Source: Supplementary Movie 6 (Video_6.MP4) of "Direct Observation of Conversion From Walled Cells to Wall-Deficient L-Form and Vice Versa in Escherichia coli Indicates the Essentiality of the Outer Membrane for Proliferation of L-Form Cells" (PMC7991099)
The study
The authors block peptidoglycan (cell wall) synthesis with antibiotics in sucrose-containing hypertonic medium, under nitrogen, and film the cells in a microfluidic plate whose ceiling traps them at a set height. They vary drugs, magnesium and genotype.

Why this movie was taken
It belongs to the tests of magnesium. Wild-type BW25113 cells receive penicillin G (PenG) in low-Mg2+ medium (no added Mg2+, estimated about 70 µM) from time 0; after 3 h, 40 mM Mg2+ is added. The corner label gives the current medium ("low Mg2+" or "high Mg2+"). Single panel, phase contrast, no fluorescent marker; ceiling height 0.7 µm. The dark square-like structures are braces of the plate, not cells. One image every 10 min; printed clock in hour:min, 00:00 to 12:00. Scale bar 5 µm.

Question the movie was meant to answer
What happens to the shape, size, number and integrity of PenG-treated cells over time, before and after the change in magnesium?

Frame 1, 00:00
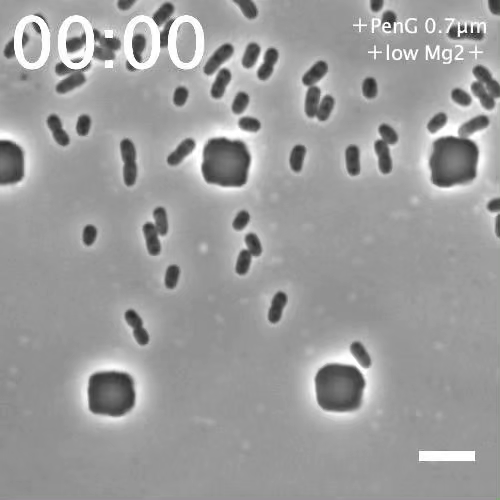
These E. coli cells still hold the shape their peptidoglycan wall gives them: straight rods and short ovals, roughly 2 to 4 µm long, with smooth outlines and round poles. Normally the wall, a cross-linked mesh between the inner and outer membranes, resists turgor, while the elongation machinery inserts new material along the sides and the FtsZ-guided divisome builds new poles at midcell. Several cells are narrowed at the middle or joined as end-to-end pairs, so the population was probably growing and dividing when loaded.

PenG blocks the transpeptidases that cross-link new strands, and autolysins that keep cutting the mesh can then open gaps in it. Sucrose lowers the osmotic drive for water entry, so a cell losing its wall may survive, held only by its membranes. The outer membrane should matter here, because Mg2+ bridges neighbouring negatively charged lipopolysaccharides; the experiment asks whether scarce Mg2+ weakens that envelope and whether restoring it at 3 h helps survivors.

At time 0 no drug effect is visible. The cells are uniformly phase-dark, meaning dense, retained cytoplasm, and I see no clear bulges, spheres or pale ghosts. The low ceiling will probably force any swelling cell to spread sideways.

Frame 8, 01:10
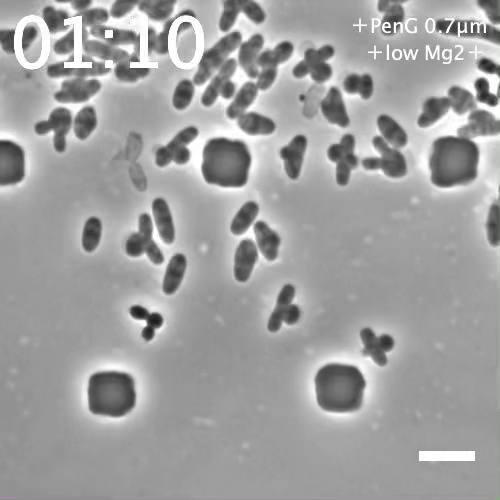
The cells keep making cytoplasm and membrane while PenG undermines their wall, and after about 40 min the wall begins to give way locally. Until then they mostly lengthen and widen as smooth rods, with isolated ovals growing from about 2 to over 3 µm. The first bulges appear at 00:40, and by 01:10 many cells are T- or cross-shaped, with rounded lobes pushing out near midcell while the rod-shaped arms persist. Most of the wall therefore still holds, and turgor probably drives membrane through gaps where septal cutting continues without cross-linking.

Outcomes now diverge. Some rods have only swollen. One constricted pair, intact at 01:00, is a pale ghost by 01:10: its contents have escaped, but its outline survives, probably kept by residual peptidoglycan. Another ghost lies among the upper cells. One bulged pair instead shrank and darkened by 01:00, suggesting water loss that concentrated its cytoplasm, perhaps after membrane damage. Without a high-Mg2+ comparison, these failures cannot yet be blamed on scarce Mg2+.

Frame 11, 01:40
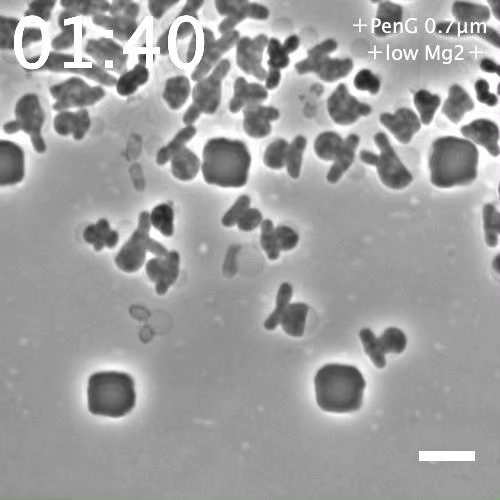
The cells now push most of their growing volume out through the wall gaps. The bulge beside the central brace widens from about 1.5 to 2.5 µm while its rod-shaped arms barely change, so the remaining wall probably still confines the rod and new membrane and cytoplasm flow into the lobe. Rods that were smooth at 01:10 have also bulged.

The envelope layers are separating too. One large bulge has a sharp, straight cytoplasmic edge beneath a pale rounded cap, probably outer membrane lifted off the inner membrane over a swollen periplasm. Scarce Mg2+ could favour this by loosening lipopolysaccharide packing, but that is untested here.

Death takes different courses. The shrunken dark pair became a ghost by 01:20, with a pale vesicle at its side, so condensation can precede lysis; other cells have newly darkened without yet emptying. One rod instead lost density as it bulged at 01:20; by 01:30 the bulge is a pale vesicle beside a faded oval, and by 01:40 the vesicle has enlarged while the body shrinks to a pale remnant. Leakage therefore probably began before the contents withdrew from the bulge.

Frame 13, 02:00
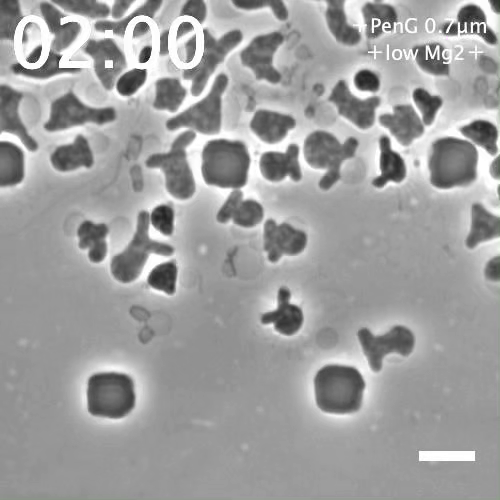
The cells are splitting further between growth and collapse, and envelope separation now looks like a step toward collapse. The bulge with the flat cytoplasmic edge had shrunk and darkened by 01:50, leaving a free pale vesicle nearby, probably its outer-membrane cap cast off. A second flat-edged cell, near the right-hand brace, condensed in the same interval. Probably the inner membrane lost ions and turgor, so the external sucrose drew water out. Most cells already condensed have not emptied, so this state can last at least 20 min.

Survivors keep growing, and their arms no longer hold a straight line, as they did at 01:40. Beside the central brace the rod halves hinge apart as the lobe lengthens and its neck widens, suggesting that the wall's midcell gap is opening. Pale vesicles in the hollows between arms probably mark more outer-membrane lifting. The leaky rod's remnant crumpled to a thin thread by 01:50, while its vesicle persists.

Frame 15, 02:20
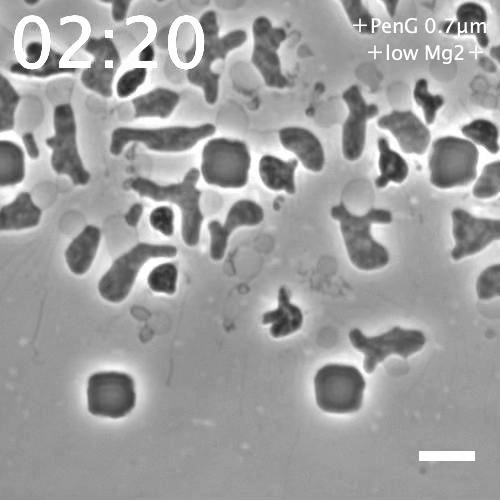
The surviving cells now grow by reshaping membrane rather than inflating round lobes. The cell left of the central brace draws its broad lobe into a narrow branch, and the triangular cell above it becomes a rod-like body about 9 µm long. Pale vesicles fill the hollows, so widening separation of outer from inner membrane may squeeze or fold the cytoplasm. I'd now soften the 02:00 link to collapse, since several cells carry large vesicles while remaining intact and growing.

One branched cell loses its upper arm between 02:10 and 02:20; a small dark fragment remains at its former tip, consistent with the arm pinching off and resealing. Whether it holds DNA is unknown. A lobed neighbour becomes a smooth oval, perhaps having slipped free of its wall remnants.

Losses continue: a lobed cell present at 02:10 is gone, with granular debris nearby suggesting lysis. Several condensed cells still persist; one has crumpled further.

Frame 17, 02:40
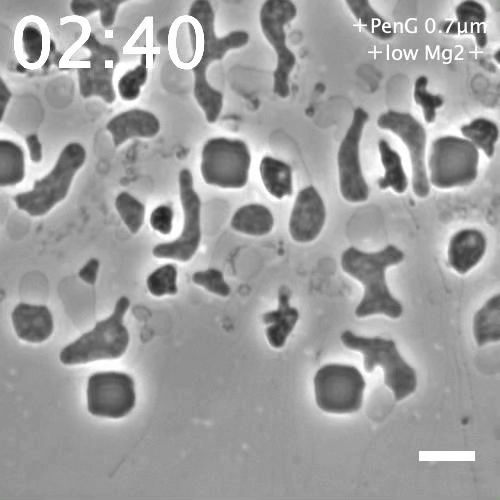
The surviving cells now break into separately sealed pieces, so membrane remodelling has begun to raise cell number. The two-lobed cell below the central brace parts at its thin neck by 02:30, and both pieces stay dense at 02:40, as does the fragment shed earlier. The 9 µm cell is replaced by an oval and a larger notched body at 02:30, probably its halves, and the branched cell next to it later loses its side arm, probably leaving the small wedge-shaped body nearby. In other L-forms, including E. coli, membrane synthesis drives such irregular scission and FtsZ is dispensable (PMC4244569); that may apply here, but the unequal pieces need not all carry a chromosome.

Scission doesn't secure survival: by 02:40 at least one of the halves is gone, with fresh debris nearby. A cell beside the right-hand brace also disappears by 02:30, leaving debris, and its triangular neighbour rounds up and then condenses. Meanwhile a smooth oval gains a flat edge and vesicle cap yet stays uncondensed, which again suggests that outer-membrane lifting alone isn't immediately lethal. Mg2+ is still low, so these divisions precede its restoration.

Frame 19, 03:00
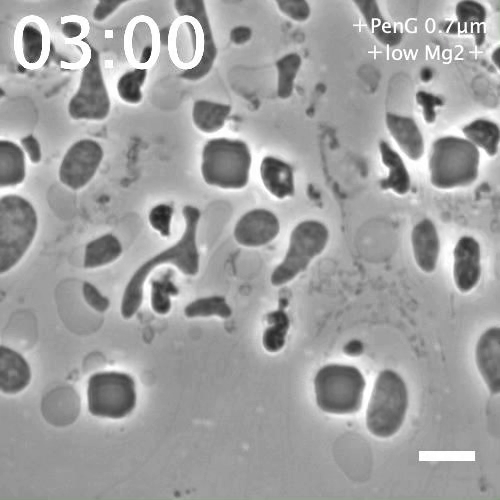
Scission now runs alongside abrupt lysis, so the low-Mg2+ phase ends with new pieces forming while other cells are lost. The branched cell above the central brace thins its neck by 02:50 and is three bodies by 03:00; its necked neighbour becomes two. The long cell at the right-hand brace splits by 02:50, and both parts stay dense. Stretched membrane necks probably collapse and reseal without a wall-built septum.

At least three uncondensed cells vanish: the H-shaped and lower-left triangular cells by 02:50, and a rod that widened and gained a vesicle cap before leaving debris at 03:00. Granules scatter where the H-shaped cell was, while its pale vesicle survives, suggesting sudden inner-membrane rupture; condensation is not a required step, at least at 10 min sampling.

Several survivors lose their angular outlines. The cell by the lower-right brace becomes a crescent, then a smooth oval, with a small dark fragment and a free vesicle nearby, probably as wall or outer-membrane constraints release. Mg2+ is still labelled low, making this the baseline for the switch.

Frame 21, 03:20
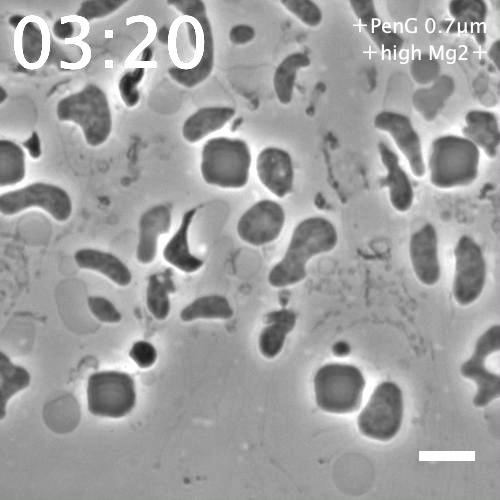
Condensed cells take water back up soon after the Mg2+ switch, so the collapse I described earlier is reversible in volume for some of them. Those beside the central brace and near the right edge swell into larger bodies of almost ordinary density, and the dark cell beside the branched one becomes a rod by 03:10. Added Mg2+ may stabilise the leaky membranes enough to rebuild ion gradients. Swelling isn't proof of recovery, though: that rod is already paler than intact neighbours, and the crumpled cell above the right-hand brace swells into pale lobes, more likely from solute entry or leakage of its contents. The medium exchange itself could also contribute, and several cells stay dark.

Intact cells change their envelope contacts too. Flat-edged cells become curved rods or crescents, one drawing away from its empty cap, suggesting release from the lifted outer membrane.

Losses haven't stopped. The large cell at the left edge is granular debris by 03:10. The branched cell loses its long arm, perhaps now the dark sphere nearby, and its remaining body condenses by 03:20.

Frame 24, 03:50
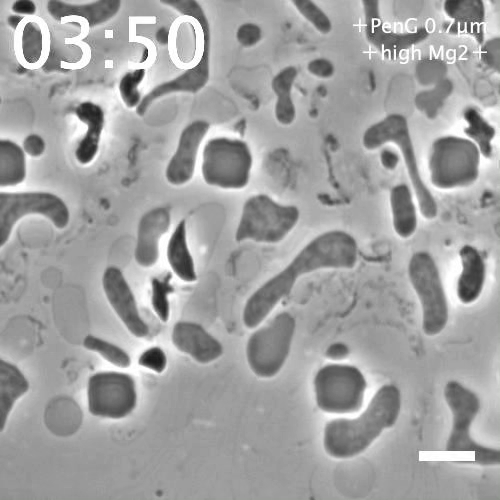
Survivors in high Mg2+ keep adding membrane and mostly remodel as elongated bodies: the necked cell below the central brace stretches from about 7.5 to 12 µm, and the oval by the lower-right brace becomes a long bent body. Surface area probably outpaces volume, so spare membrane is drawn into arms and necks. Scission continues too. The crescent in the upper middle lengthens, then parts into a dumbbell and a small oval by 03:50, while a reswollen cell near the right-hand brace sheds its tip as a small dark body. One small rod lengthens away from its empty vesicle, probably leaving lifted outer membrane behind.

The reswelling noted at 03:20 was often temporary: one cell left of centre and the one near the right edge condense again by 03:30, another at the right-hand brace darkens by 03:40, and the cell beside the central brace is a ghost by then. One dark pair instead swells into a large, pale, smooth oval, so solute entry may exceed its recovery. A previously ordinary cell at the upper left newly condenses by 03:40, so Mg2+ has not stopped membrane failure.

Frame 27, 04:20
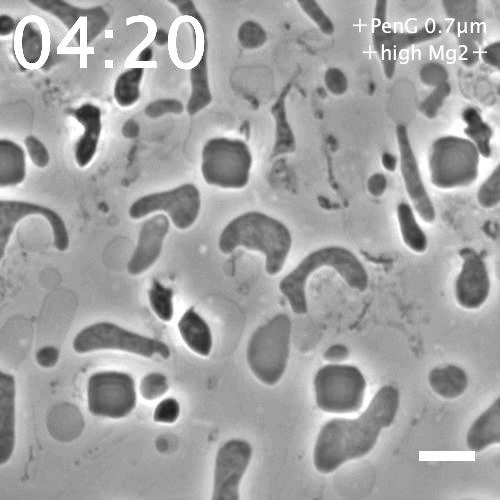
Surviving cells multiply mainly by shedding arms and splitting at stretched necks. The hooked cell above and left of the central brace thins its arm by 04:10 and releases it as a small curved piece by 04:20. Near the right-hand brace, the branched cell becomes a straight rod by 04:10, with a small round body probably pinched from its lost arm. The 12 µm cell reaches about 15 µm by 04:00 and 19 µm by 04:10, then is a shorter crescent by 04:20, probably after parting at its neck. Other cells bend around pale vesicles, suggesting that lifted outer membrane constrains where spare membrane can go.

Some condensed cells now rehydrate more gradually. Those at the upper left and right edge, and the crescent with an empty cap, broaden while staying dense, which fits partial resealing better than leakage; growth has not yet been shown. I see no clear lysis of a large uncondensed cell, though drift complicates counting. Membrane failure continues: the small rod below the right-hand brace, which had reswelled by 03:20, condenses again by 04:00, and the upper-middle dumbbell becomes ragged by 04:20.

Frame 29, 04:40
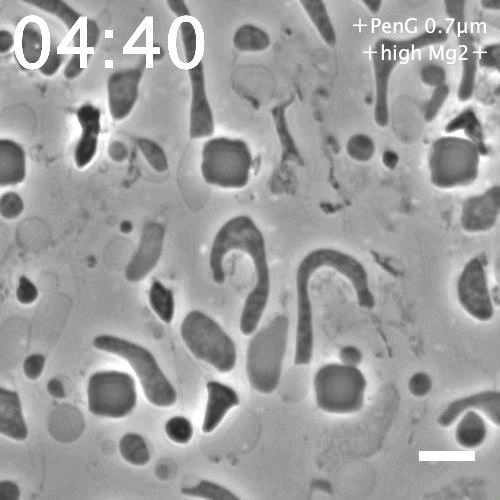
The survivors now turn spare membrane into long tubes. The horseshoe cell above the lower-right brace stretches from about 12 to almost 20 µm along its curve while its arms narrow, and its neighbour draws out a thin-waisted tail. Such fast elongation with thinning fits reshaping of existing surface plus some growth. The extending arm ends square against a pale vesicle that shifts ahead of it, so the tube probably still lies inside lifted outer membrane. The hooked cell left of the central brace loses its arm by 04:30, probably leaving the small dark body nearby, and rounds into an oval by 04:40.

High Mg2+ doesn't abolish lysis: the large lobed cell by the lower-right brace looks paler at 04:30 and is a granular ghost at 04:40, perhaps after leakage weakened it.

Recovery remains uneven. One of two condensed cells at the upper left regains ordinary density by 04:30 and keeps it, and the one near the right edge swells again by 04:30; others stay shrunken, one still carrying its empty cap. The swollen pale oval neither grows nor divides, supporting solute entry rather than recovery.

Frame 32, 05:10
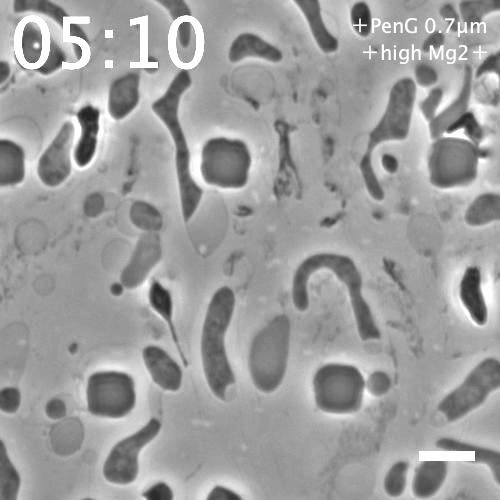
The long tubes described at 04:40 prove to be a stage before scission. The horseshoe cell releases its long arm by 04:50, and by 05:00 that arm has shortened and broadened into a compact body, so the excess surface gathered in the tube can relax once it seals. The thin-waisted neighbour parts by 05:00, and so does the cell bending around the lower-left brace. The daughters of that last cell stay joined by a faint thread, probably outer membrane still shared after the inner membranes sealed; separation of the two layers may be staggered. Several daughters drift out of view, so their fate is unknown.

Condensed cells differ from these. One grows a dark filament to about 4 µm between 04:40 and 05:10, probably a membrane tether drawn out by flow or by a departing neighbour rather than growth. The D-shaped cell near the right edge, twice reswollen since the switch, condenses again by 05:00, so rehydration there did not restore a stable membrane, though I see no clear new lysis.

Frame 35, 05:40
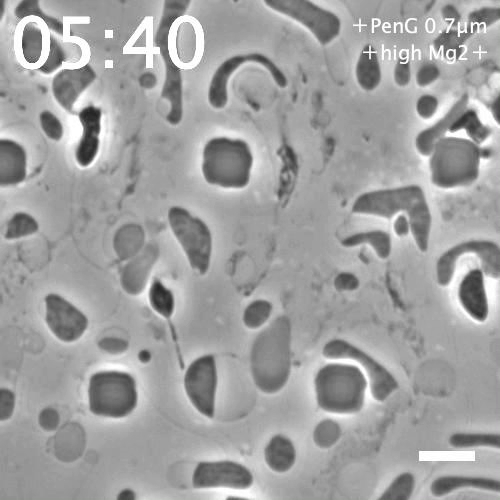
Surviving cells keep turning stretched arms into separate bodies. The long cell beside the central brace parts at its thin neck by 05:20, and the branched cell near the right-hand brace releases its lower arm over the same interval. That arm reshapes into a small bent cell, and by 05:40 a pale outline spans the gap to its parent. This supports the 05:10 idea that inner membranes can seal while outer membrane stays shared. The horseshoe cell thins by 05:20 and is replaced by compact bodies by 05:30, probably its pieces, though drift makes their lineage uncertain. Above the central brace, a bean-shaped cell stretches from about 5 to over 10 µm around an empty vesicle, narrowing as it goes.

A half-moon cell now fills only part of a large vesicle without condensing, so a swollen periplasm can coexist with retained cytoplasm. To the left, an oval cell fades while keeping its outline, and so, slightly, does the adjoining rod, which has been pale since it reswelled at 03:10; slow leakage despite high Mg2+ is likely. The condensed cell near the right edge broadens but stays dark; the other's filament turns beaded without lengthening, favouring a passive tether.

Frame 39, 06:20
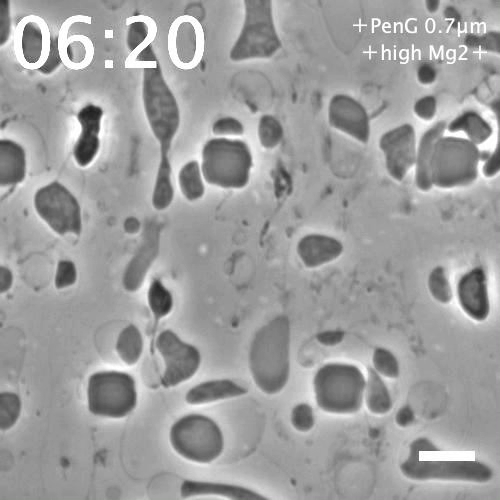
Surviving cells repeat a stretch, part and relax cycle, so most new bodies still come from membrane necks giving way. The large cell at the top draws into a dumbbell by 06:00 and is two compact bodies by 06:10. The bean-shaped cell above the central brace has split by 05:50. One daughter then bends around the brace and parts again by 06:20, so daughters can re-enter the cycle within half an hour. Obstacles may favour scission by bending and thinning the cell.

The half-moon cell rounds up by 06:00 and enlarges inside its vesicle without dividing. Its flat side was therefore not fixed by wall, though smooth swelling could mean solute entry as well as growth.

The faded pair diverges: one cell frays and stays pale, while its oval neighbour drifts away and looks denser by 06:20. If that is the same cell, its leakage, inferred at 05:40, was partly reversible. The right-edge condensed cell pales centrally but keeps a dark rim, suggesting incomplete rehydration. I see no clear new lysis.

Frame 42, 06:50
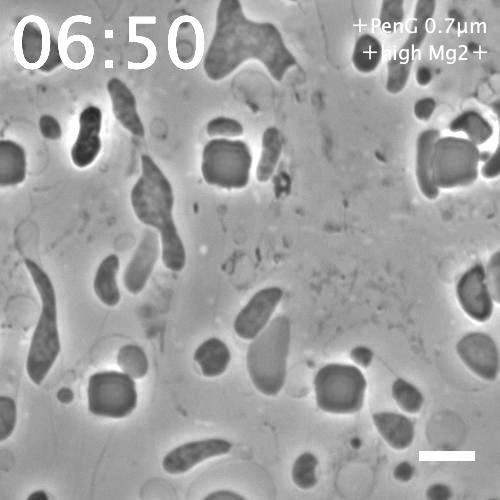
The survivors turn compact bodies into long ones within half an hour and split some of them, so the scission cycle continues. The dumbbell at upper left sheds its lower lobe by 06:30, and the remainder stretches to about 15 µm by 06:40, then parts into two bodies lying tip to tip by 06:50. The angular cell at far left lengthens from about 5.5 to 12 µm while narrowing, its tip tapering into a pale vesicle, probably lifted outer membrane.

Stretching does not always end in division: a cell right of centre grows a thin tail by 06:40 but is a short rod at 06:50, so the tail was probably reabsorbed, though unseen shedding is possible.

The filament-bearing condensed cell lyses by 06:30, leaving a pale smear, whereas the condensed cell at upper left broadens and smooths by 06:50, again taking up water. The lens-shaped cell at the lower-left brace rounds and pales, suggesting leakage or solute entry rather than growth.

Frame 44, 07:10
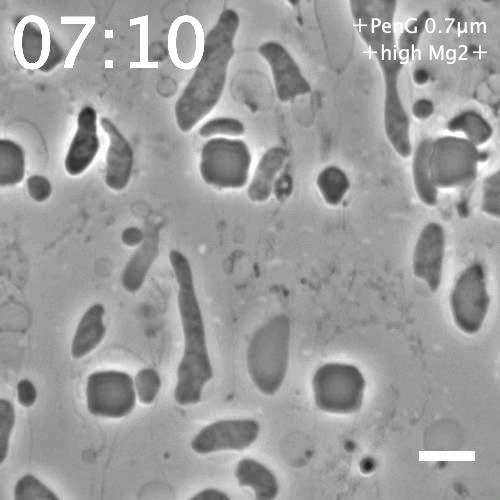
Scission remains the main visible route to new bodies. The arched cell at the top narrows its bridge by 07:00 and becomes two bodies of about 11 and 5.5 µm by 07:10. A faint thread still joins them, further support for staggered sealing in which the outer membrane parts after the inner. The cell with the broad waist draws into a tube, from about 10.5 to 14 µm within 10 min, probably by reshaping existing surface more than by growth. It stays unsplit at 07:10.

Small pieces remain vulnerable: at the lower-right brace, where several fragments lay at 06:50, only a dense dark bead is left at 07:00, probably one of them shrunken by water loss through a leaky membrane; the others have left view, perhaps by drift. The right-edge condensed cell instead broadens and its interior evens out, indicating further rehydration. The pale oval at the lower-left brace becomes smaller and somewhat denser, so the 06:50 leakage or solute entry may not be one-way.

The far-left cell thins, then disappears; faint granules there could mean lysis, but strong drift also carries cells away.

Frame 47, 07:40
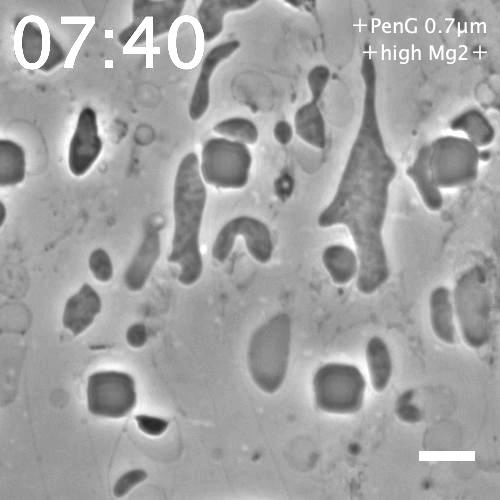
Surviving cells keep converting stretched necks into new bodies, and tubes also prove able to widen again. The 11 µm cell hooks around the central brace, stretches to about 20 µm along its curve with a thin waist by 07:30, then is two bodies by 07:40. At left, a hooked cell probably sheds its knob as a small oval. The angular upper cell draws into a dumbbell on a hairline neck, yet one face stays flat against its pale cap, so lifted outer membrane probably still holds that end. The largest visible cell, a long ribbon at 07:30, broadens to about 6 µm by 07:40, probably as cytoplasm flows in and excess surface relaxes.

Membrane recovery and failure still coexist in high Mg2+. The dark cell right of centre regains near-ordinary density by 07:40. The right-edge condensed cell becomes broad and even too, but by 07:40 it is paler than the intact cell beside it, so it is probably losing contents rather than recovering. The small cell beside the lower-left brace instead collapses into a dark half-moon within a large vesicle, probably losing water from its cytoplasm while its outer membrane stays expanded.

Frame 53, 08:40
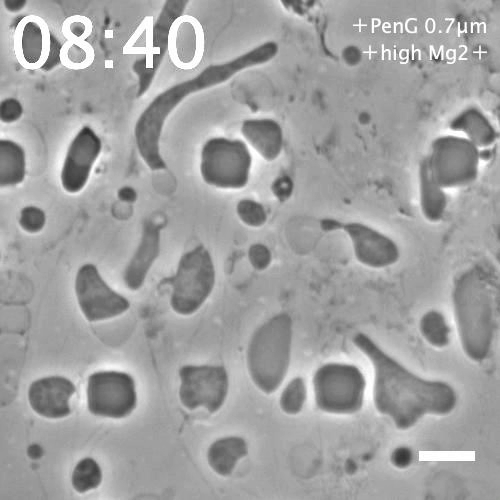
Scission continues, and the bending arch gives its clearest sequence yet. The cell stretches around the pale vesicle in its hollow from about 9 to 16 µm by 08:00, thinning throughout, and at 08:10 only small compact bodies remain there, probably its fragments. The huge ribbon draws out a thin, uneven neck by 08:00 and appears as separate bodies by 08:10, so large cells follow the same route. The angular dumbbell parts by 07:50; its lower daughter then rounds, while pale vesicles stay beside it.

Stretching remains reversible: the half-moon cell above the central brace thins into a crescent by 08:00, then relaxes into a wedge without visible division. The small body beside it enlarges from about 1.9 to 2.5 µm while staying dense, suggesting that some small pieces can grow, though its DNA content is unknown.

Condensed cells fare unevenly. The upper-left one smooths but stays dark, and the half-moon in its vesicle becomes a dark sphere by 08:00. The right-edge one keeps its outline but fades to a pale, ragged-edged body by 08:30, so its long swelling probably ended in loss of contents. I see no clear large-cell lysis, though drift hides many fates.

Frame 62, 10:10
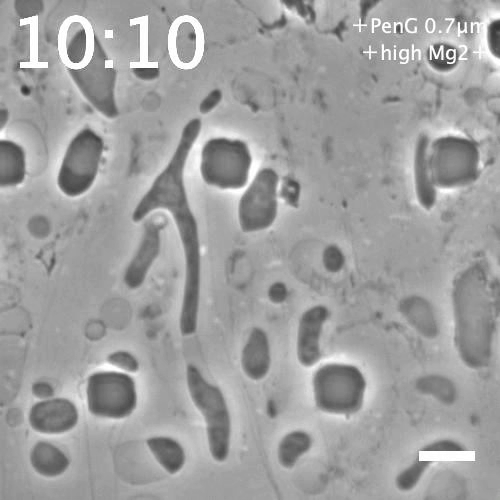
Surviving cells still make bodies by stretching and parting, and the beading of one tube is followed by shedding of its tip. A long cell left of the central brace spans about 25 µm at 09:40; by 09:50 two bodies lie end to end there, and a pale sleeve still bridges their gap at 10:10, again suggesting outer membrane shared after inner-membrane sealing. The upper body's beaded tip is a separate 2 µm rod by 10:10, while its flank extends a side arm toward a stationary rod. Surface tension may be pinching narrow ends as spare membrane feeds new branches. Draping over that same rod, an earlier hooked cell had split by 09:10.

Division isn't tied to size: the wedge right of the central brace gains roughly half its area or more without dividing. The condensed upper-left cell slowly broadens, fitting continued rehydration, whereas the large pale body near the right edge stays unchanged, so it is probably inactive. The swollen pale oval, undivided for over six hours, fails abruptly: intact at 09:50, it is a shrunken wedge at 10:00 and a small dark speck at 10:10, so solute-filled cells can still rupture in high Mg2+.

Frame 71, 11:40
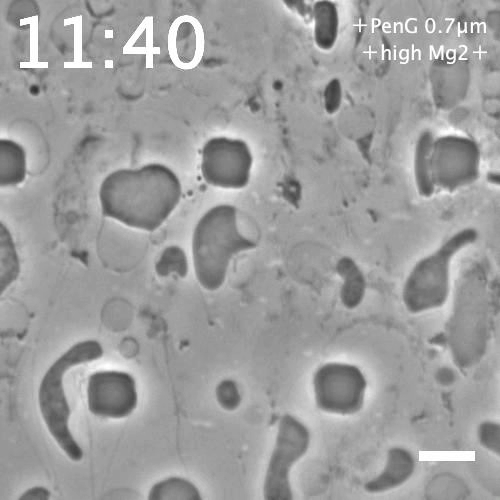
Surviving cells keep dividing by bending over obstacles. The side arm draped over the stationary rod sheds a small piece by 10:20, and by 10:40 its parent has become a separate curved body and a tube over 20 µm long, which is two bodies by 10:50. The cell at the lower-right brace stretches around it into an arch, then parts by 11:10. Bending probably thins the membrane until it pinches.

Large cells can reshape without dividing: the upper-left one becomes a broad heart, while the wedge below the central brace curls around a swelling vesicle, suggesting that the periplasm dents its cytoplasm. Some small pieces clearly grow, strengthening the 08:40 inference: one lengthens from about 2.3 to 4.5 µm and leaves its empty vesicle.

Lysis continues. The stationary rod, a condensed cell that reswelled at 03:10 and never visibly divided, empties by 11:10, and the upper-left condensed cell is a granular ghost by 11:30, so its rehydration, noted at 10:10, was not lasting recovery.

